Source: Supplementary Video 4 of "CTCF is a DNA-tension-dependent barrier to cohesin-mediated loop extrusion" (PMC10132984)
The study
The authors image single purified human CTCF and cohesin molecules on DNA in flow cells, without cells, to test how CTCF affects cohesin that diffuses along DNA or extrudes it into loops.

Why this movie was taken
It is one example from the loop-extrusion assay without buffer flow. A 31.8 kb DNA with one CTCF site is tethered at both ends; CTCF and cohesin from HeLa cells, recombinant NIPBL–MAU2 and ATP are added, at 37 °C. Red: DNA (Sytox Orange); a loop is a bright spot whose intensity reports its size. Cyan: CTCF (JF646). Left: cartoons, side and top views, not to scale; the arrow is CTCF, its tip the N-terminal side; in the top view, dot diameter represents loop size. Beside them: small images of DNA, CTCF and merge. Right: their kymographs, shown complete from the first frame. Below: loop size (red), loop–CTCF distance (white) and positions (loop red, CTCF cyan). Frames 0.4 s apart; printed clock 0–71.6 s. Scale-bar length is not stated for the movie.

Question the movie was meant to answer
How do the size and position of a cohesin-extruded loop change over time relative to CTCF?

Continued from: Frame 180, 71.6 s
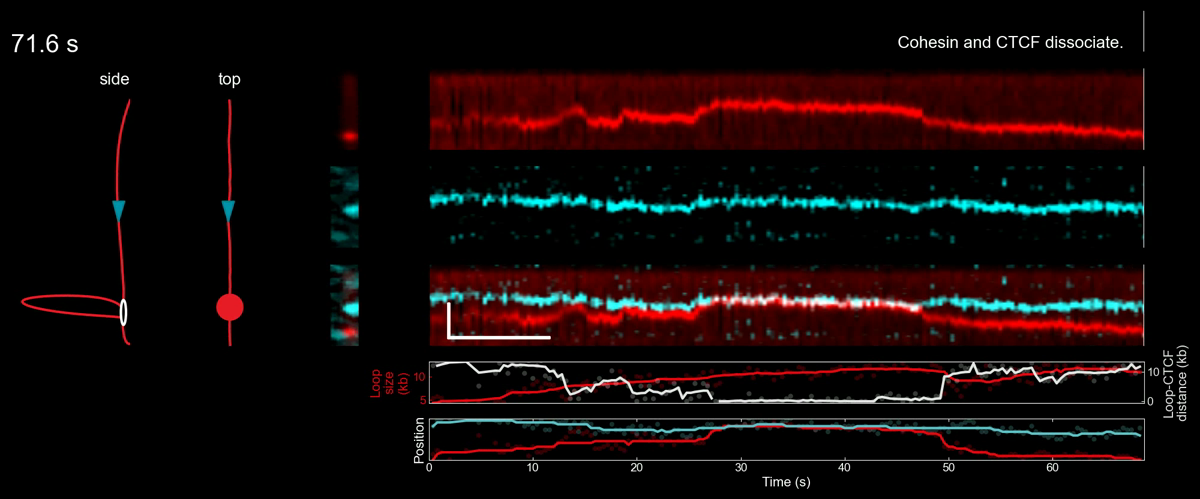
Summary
Cohesin, an ATP-driven motor activated by NIPBL–MAU2, gathers tethered DNA into a loop, while CTCF sits at its site as an oriented barrier. The loop began at about 5 kb, 10–13 kb from CTCF on its N-terminal side. It grew in a burst to 8–9 kb by 10–12 s, lost DNA as it first approached CTCF at 13–15 s, then regrew to about 10 kb as it moved away. A second jump near 19 s left it about 3 kb short. Cohesin reached CTCF at about 28 s and stayed for roughly 20 s. The loop still grew there, slowly, to about 12 kb, from the arm away from CTCF, and the pair drifted together toward that tether. Just after 49.2 s cohesin separated abruptly to about 7–9 kb from CTCF. At the same moment the loop shrank to about 6–8 kb and CTCF moved back the other way. The loop regrew from about 52–53 s to 11–12 kb by 62 s, then levelled off and drifted farther from CTCF. Rising tension in the fixed DNA probably limits growth, but it was not measured.

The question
The movie partly answers it. Loop size and position relative to CTCF are clear: back-and-forth movement with bursts of growth and loss before the encounter (0–27.2 s), a near-zero gap with continued slow growth (about 28–49 s), and abrupt separation with immediate shrinkage (50.0 s), followed by regrowth (to 71.6 s). The drawn curves are smoothed and hide the fast losses, which show in the individual points and the loop's own signal. A reversible, one-sided barrier is the likeliest reading, because during the association the arm away from CTCF loses DNA while the CTCF-side arm does not. The movie does not prove direct binding, because overlap is limited by resolution and cohesin is unlabelled. Nor does it separate what CTCF does to direction or speed from slippage and tension. This is one molecule, without a CTCF-free or reversed-orientation control.

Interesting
First, both the first approach (about 12–15 s) and the final approach (26–28 s) moved DNA onto the tether-side arm, and the loop lost DNA in the first and dipped briefly in the last. The retreat between them came with fast growth from the tether side. Cohesin may travel toward CTCF partly by letting DNA pass through, not only by reeling. I am moderately confident; the loop is bright enough to reach the display limit and arm signals are approximate. Labelling positions on both arms would test this.

Second, at release the loop lost several kilobases within one 0.4-s frame while CTCF moved back. CTCF may stabilise a loop that is under tension, so that breaking the contact lets DNA slip. Another movie from this study shows the same shrinkage on release. The loss is clear, but its cause is a guess. Measuring dwell time and loss at controlled force, with CTCF lacking its cohesin-binding N-terminal segment as a control, would test this.

Third, after this loss the loop regrew to a similar plateau far from CTCF. Slippage may reset tension and let the same cohesin restart. Confidence is low to moderate; labelled cohesin would exclude replacement, and varying tether spacing should shift the plateau.

